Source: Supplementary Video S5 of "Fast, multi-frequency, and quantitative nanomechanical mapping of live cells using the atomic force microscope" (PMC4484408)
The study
The authors develop a faster way of scanning live cells with an atomic force microscope (AFM), using the cantilever's mean deflection as feedback, and convert the signals into maps of local mechanical properties. They apply it to cultured fibroblasts and human breast cancer cells.

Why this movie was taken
It follows a live MDA-MB-231 breast cancer cell expressing Syk-AQL-EGFP, a Syk kinase engineered to be blocked by the drug 1-NM-PP1 (5 µM), in medium at 37 °C. This is not fluorescence: each picture is a single-panel, line-by-line AFM scan, with colour (black, red, yellow, white) coding the elastic storage modulus (local stiffness) calculated with Sneddon's cone model. No colour scale, clock or scale bar is visible; white presumably means high or off-scale values, and black patches and streaks may be off-scale or failed pixels. Maps were taken every 90 s after adding the inhibitor; about 16 distinct maps are each held for many frames. Whether the first precedes the drug is not stated.

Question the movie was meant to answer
Does the cell's local stiffness change over time after Syk is inhibited, and if so where and how fast?

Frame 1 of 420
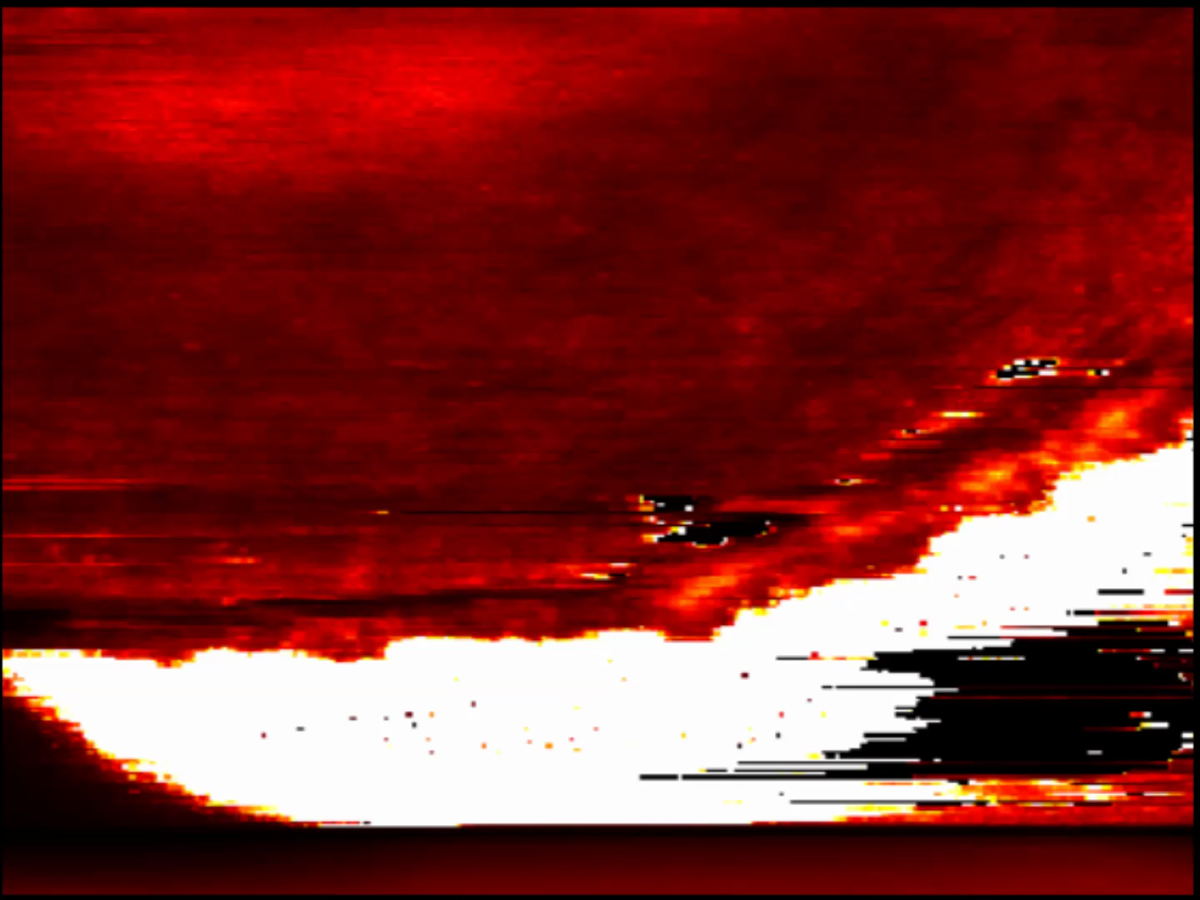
The cell is a live MDA-MB-231 breast cancer cell whose stiffness at this scale comes mostly from the actin cortex beneath its membrane, tensed by myosin II and anchored to the dish through adhesions. Syk is a tyrosine kinase that, in other work, phosphorylates cytoskeletal, adhesion and microtubule-associated proteins. The Syk-AQL version accepts 1-NM-PP1, so the drug can block its activity within minutes without removing the protein. If Syk signalling sets actin assembly, tension or adhesion, stiffness should shift over successive 90 s maps; any endogenous Syk would be spared.

In this first map, which may or may not precede the drug, the cell body is soft and fairly even, with a broad, moderately stiffer zone far from the edge, perhaps denser cortex or stress fibres. Near the margin, stiffer patches line up parallel to the boundary, as peripheral actin bundles might, although the tip also feels the rigid dish through thin cytoplasm there. The saturated band beyond is most likely bare dish, making its ragged border the cell edge. The black area within it is probably failed measurement rather than soft material, and the low-modulus area on the band's far side could be a neighbouring cell or an artefact. One map cannot yet show a drug response.

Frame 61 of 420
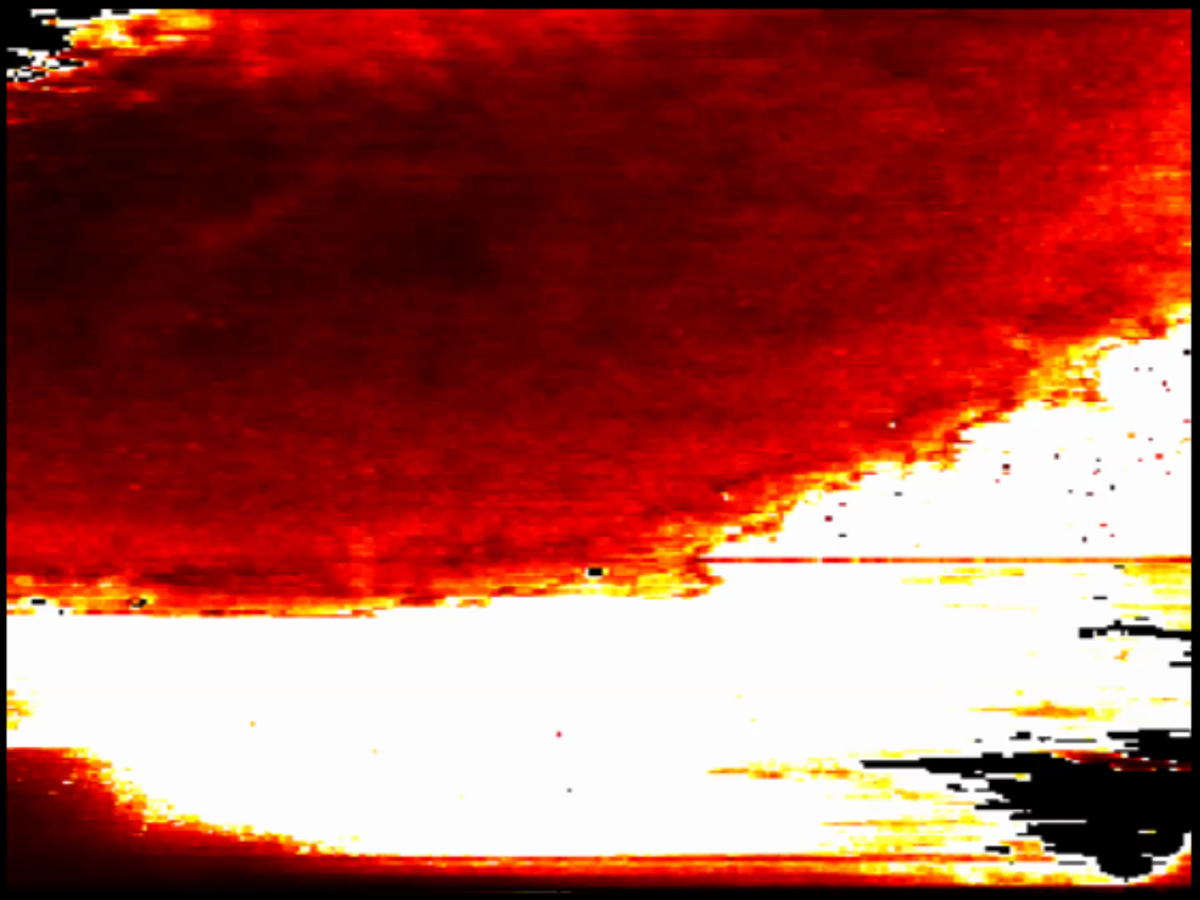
The cell's margin is pulling back and its stiffness is redistributing within the first maps after Syk-AQL is blocked. The movie labels the second map "After the inhibitor addition", so the first was most likely the pre-drug baseline. The edge moves inward in both later maps, most along its oblique stretch, and the loss-modulus and indentation maps from the same scans show the same retreat. The low-modulus area across the gap does not follow it and lies farther away in the third map, so uniform stage drift alone cannot explain the widening.

The separate stiff patches along the oblique margin give way to a more continuous stiff rim, and by the third map stiffening reaches into the adjoining cytoplasm. The interior reads softer than at baseline, but the tip's phase and the indentation also shift across the whole cell between the first two maps, so measuring conditions may have changed and this drop is not secure. Loss of Syk activity may be loosening peripheral adhesions or shifting myosin tension, letting the edge retract and its actin compact. Alternatively, the margin may simply be thinning so the tip feels more dish. With one baseline map, and no untreated control here, spontaneous motility remains possible.

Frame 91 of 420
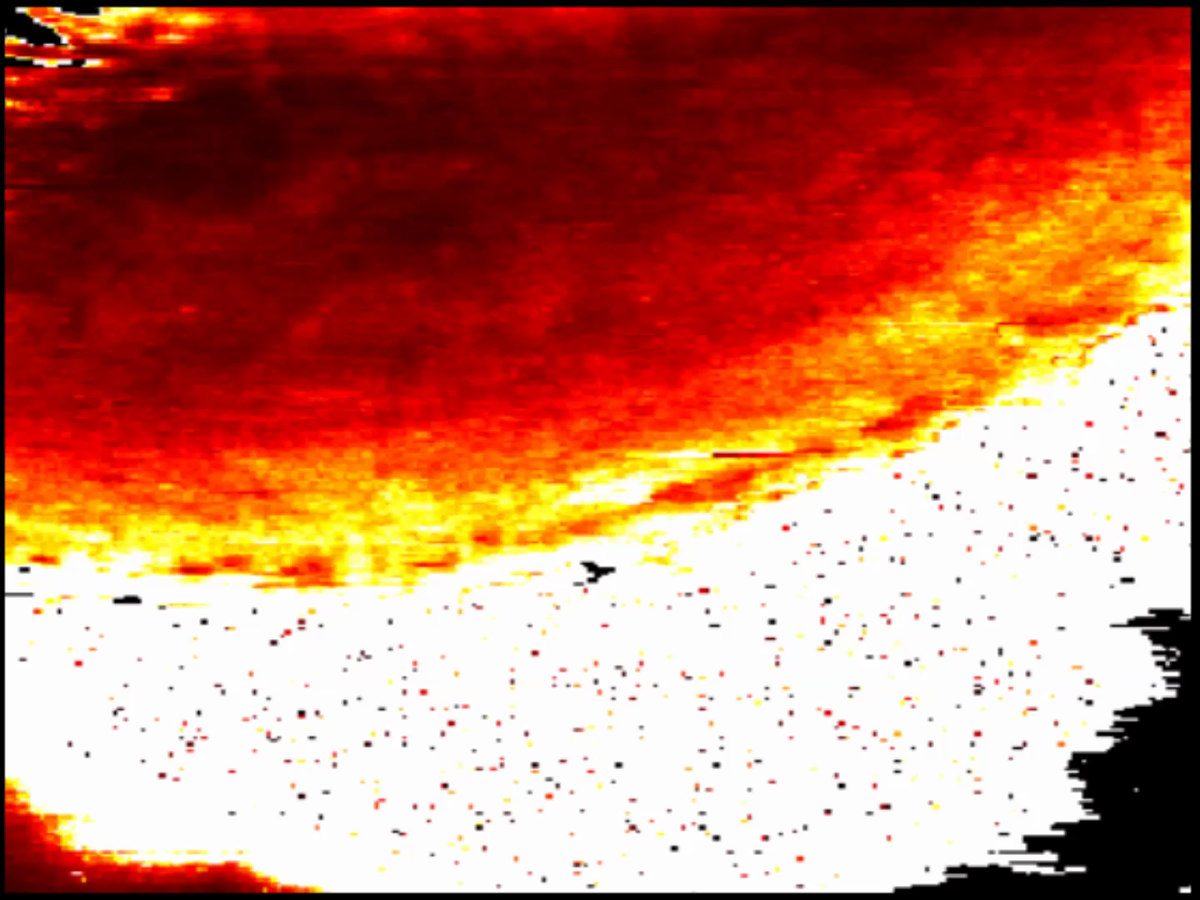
The cell's periphery stiffens sharply, and a weaker rise now reaches into the soft body, so the mechanical change is graded from the margin inward. In the next 90 s map, about 4.5 min after the first, the narrow stiff rim has become a broad belt along the entire edge. The inner cytoplasm also reads stiffer than one map earlier, while the deepest part of the body is unchanged.

The outer cell margin retracts only modestly, by about 2% of the map height along the lower edge and up to 4% along the oblique edge. Its protruding corner seems lost here because the outermost lamella now reads off-scale; the loss-modulus and indentation maps still show that corner, with cell material out to the small dark spots that have kept their places. So the outer strip is still attached, and probably so thin that the tip feels the dish; in other work, uncorrected contact models overestimate modulus at thin cell margins (PMC5751394).

Blocking Syk-AQL may be letting actomyosin tension build or bundle in the peripheral cortex, but a flattening lamella would give the same belt. The softer streaks parallel to the edge lie on ridges in the deflection map, which suggests thicker folds or ruffles. A uniform calibration shift is unlikely because the deepest body did not change.

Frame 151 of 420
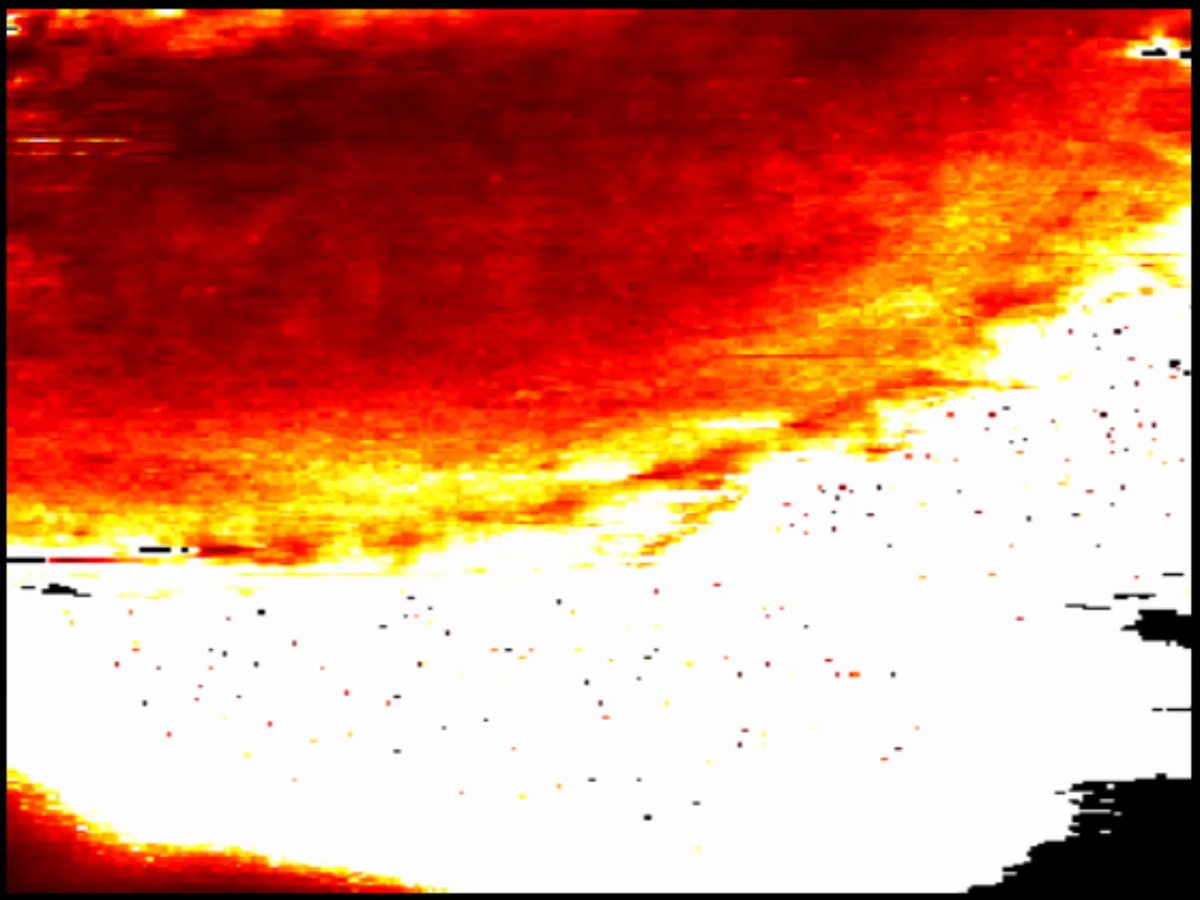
The stiffening peaks and then begins to ease, while the cell keeps its layout of a stiff periphery around a softer body. In the first of these two maps, about 6 min after the first scan, the belt and the interior both reach their highest readings so far; in the second they fall back a little. The high-modulus zone also reaches farther inward along the oblique stretch.

The lower margin has almost stopped retracting, as the loss-modulus and indentation maps show, although its outer strip reads off-scale. The oblique margin does draw in, by roughly 5% of the map height over the interval, and turns from smooth to scalloped, as patchy release of adhesions would do. The thin fringe outside the belt is the rim of the lamella: the gap behind it is still cell, but very thin, so the tip probably reads mostly dish there.

The softer streaks survive inside the belt for minutes and continue to lie on deflection ridges, which favours stable raised folds over fast ruffles. They shift slightly inward while the lower margin and its failed-measurement spots stay put, so the folds are moving within the cell rather than the stage drifting. The low-modulus region across the gap shrinks, then returns larger, so its earlier recession was not a steady retreat.

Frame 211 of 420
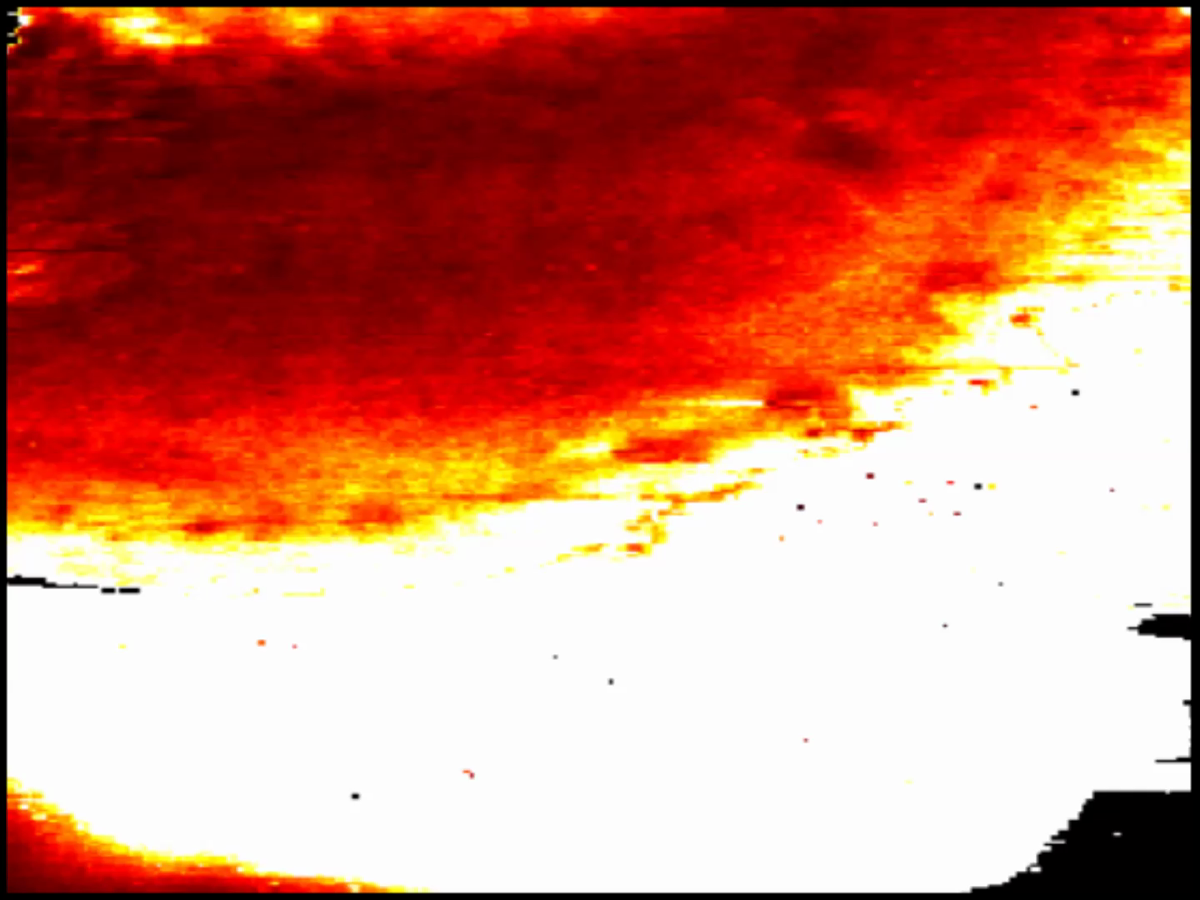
The cell's stiffness keeps easing from its peak while its folds and thicker cytoplasm pull inward from an outer margin that stays where it is. Over two more maps, to about 10.5 min, the belt along the lower edge and the middle oblique stretch both soften, and the interior softens slightly too. At the most distant oblique end, off-scale readings reach farther inward, and the stiffer zone on the body's far side rises.

The off-scale zone along the lower edge now extends about 6–7% of the map height inside the true margin, up from about 4%. The loss-modulus and indentation maps show that this zone is still cell and that its outer edge has not retracted measurably, on either the lower or most of the oblique stretch. The cell is therefore not losing ground on the dish; it is leaving a widening, very thin lamella in place. The isolated stiff fringe is part of that lamella's rim.

The soft streaks shorten into patches, still on deflection ridges that are drawing away from the rim, and another soft patch appears deeper in the body. The failed-measurement spots stay put, which argues for movement inside the cell rather than drift. Actomyosin drawing cytoplasm inward while peripheral adhesions hold would fit, and partial relaxation of tension could explain the easing, but neither tension nor adhesion is measured here.

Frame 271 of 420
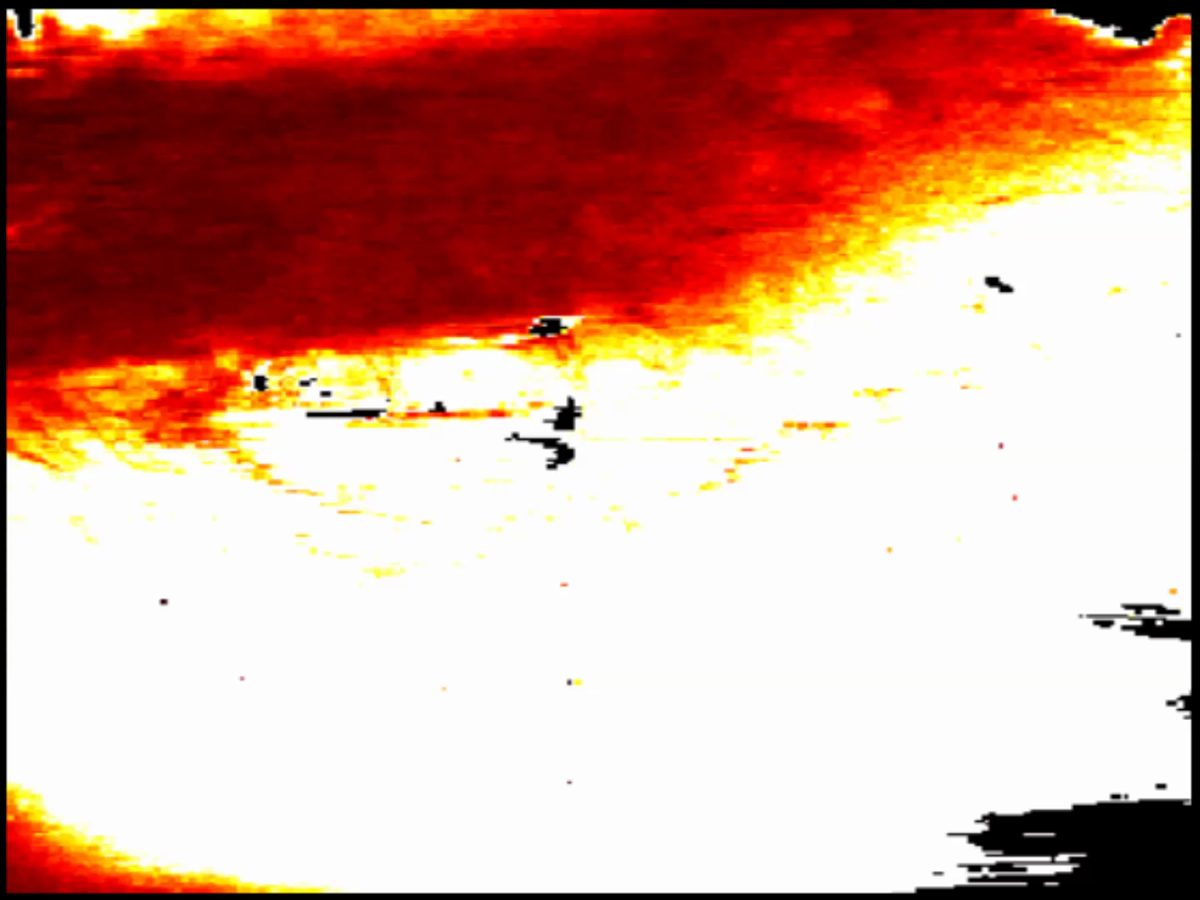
The cell's body now pulls away from its own spread lamella, and a hole opens between the two. In the first of these maps, at about 12 min, the stiffness gradient along the lower edge sharpens into a step between soft body and belt. The deflection map shows dark hollows in the lamella just outside the body, so the step marks real thinning there and not just a change partway through a scan. Along the oblique stretch the off-scale zone jumps inward by as much as 15% of the map height, yet the loss-modulus and indentation maps keep the outer margin almost in place: this lamella has become too thin or stiff to read, but it has not retracted.

In the next map most of the lower belt becomes off-scale, as an oval hole exposes dish between body and rim. The ragged piece at one end is surviving lamella, and the thin broken arcs trace the outer rim, still near its earlier position. Most of the lower off-scale zone is still cell-covered. The failed pixels lie along the hole's borders, as loose torn edges might cause.

Contractile pull on a well-anchored, thinning sheet could tear it this way, with the body rounding up and reading softer. The repeatedly scanning tip may also have helped tear it. A stiffer patch appears deeper in the body near the oblique edge. The region across the gap barely moves, which rules out simple drift.

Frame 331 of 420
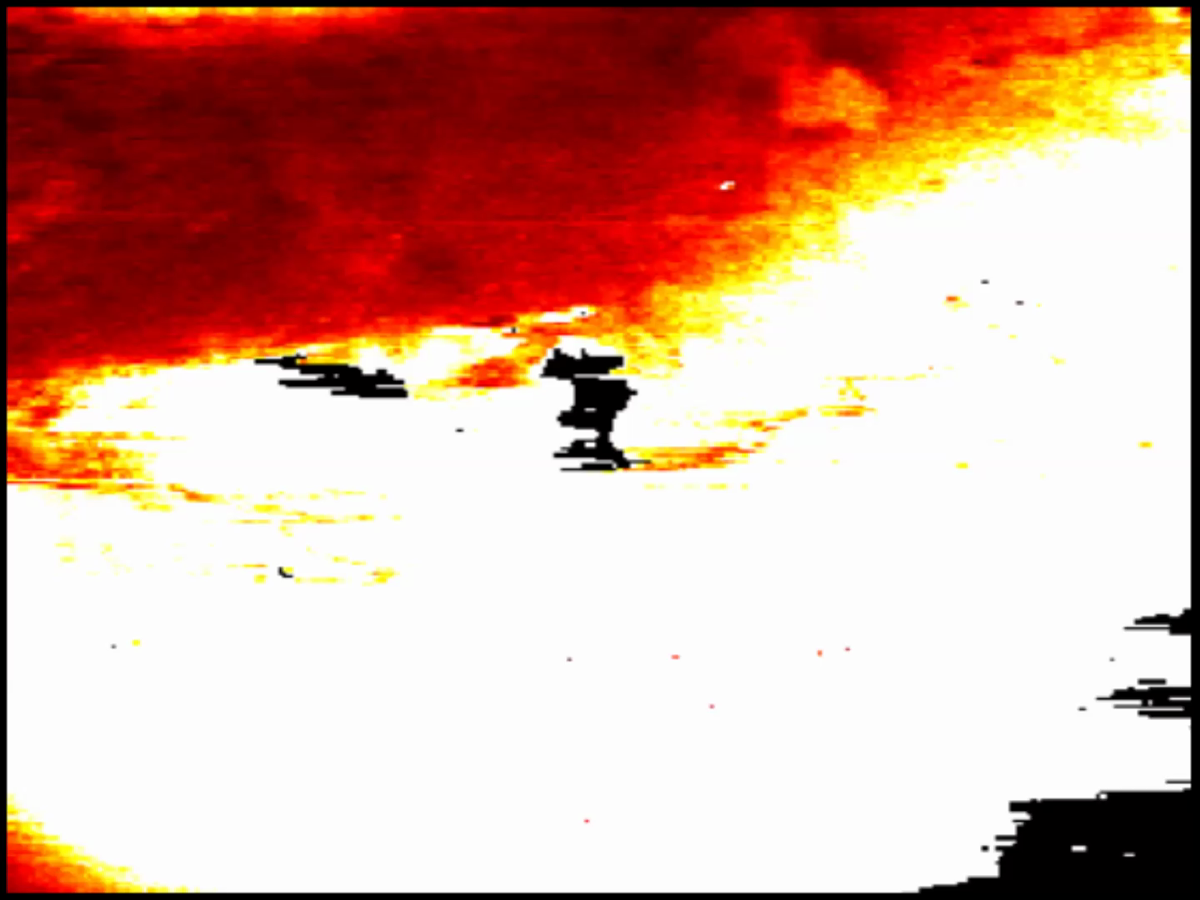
The hole in the cell's lamella breaks through its outer rim, so the torn sector opens onto bare dish while the oblique lamella stays attached. In the first of these maps the rim below the hole is gone, and surviving lamella in the lower off-scale zone falls from most of it to about half, then slightly less. The ragged remnant is hollowed into a curved finger. The small soft tab just outside the body lies inside the hole and shows as a raised strip in the deflection map, so it is probably a loose flap of torn membrane and cortex; it then partly stiffens. Failed pixels spread beside it, so tip-induced damage remains plausible.

Along the oblique edge, what advances inward is mainly the boundary of off-scale readings. The loss-modulus and indentation maps show a scalloped lamella still covering about four-fifths of that zone, with only modest retraction, greatest at its most distant stretch. The broken arcs are parts of this lamella's edge.

The cytoplasm behind the oblique edge stiffens strongly, the deeper stiff patch becomes more distinct, and the interior rises slightly, perhaps from compacting actin or from thinning over the dish. The stiff zone along the body's far side shrinks, so the rise is not cell-wide. These local changes follow the tear and cannot be credited to Syk inhibition alone.

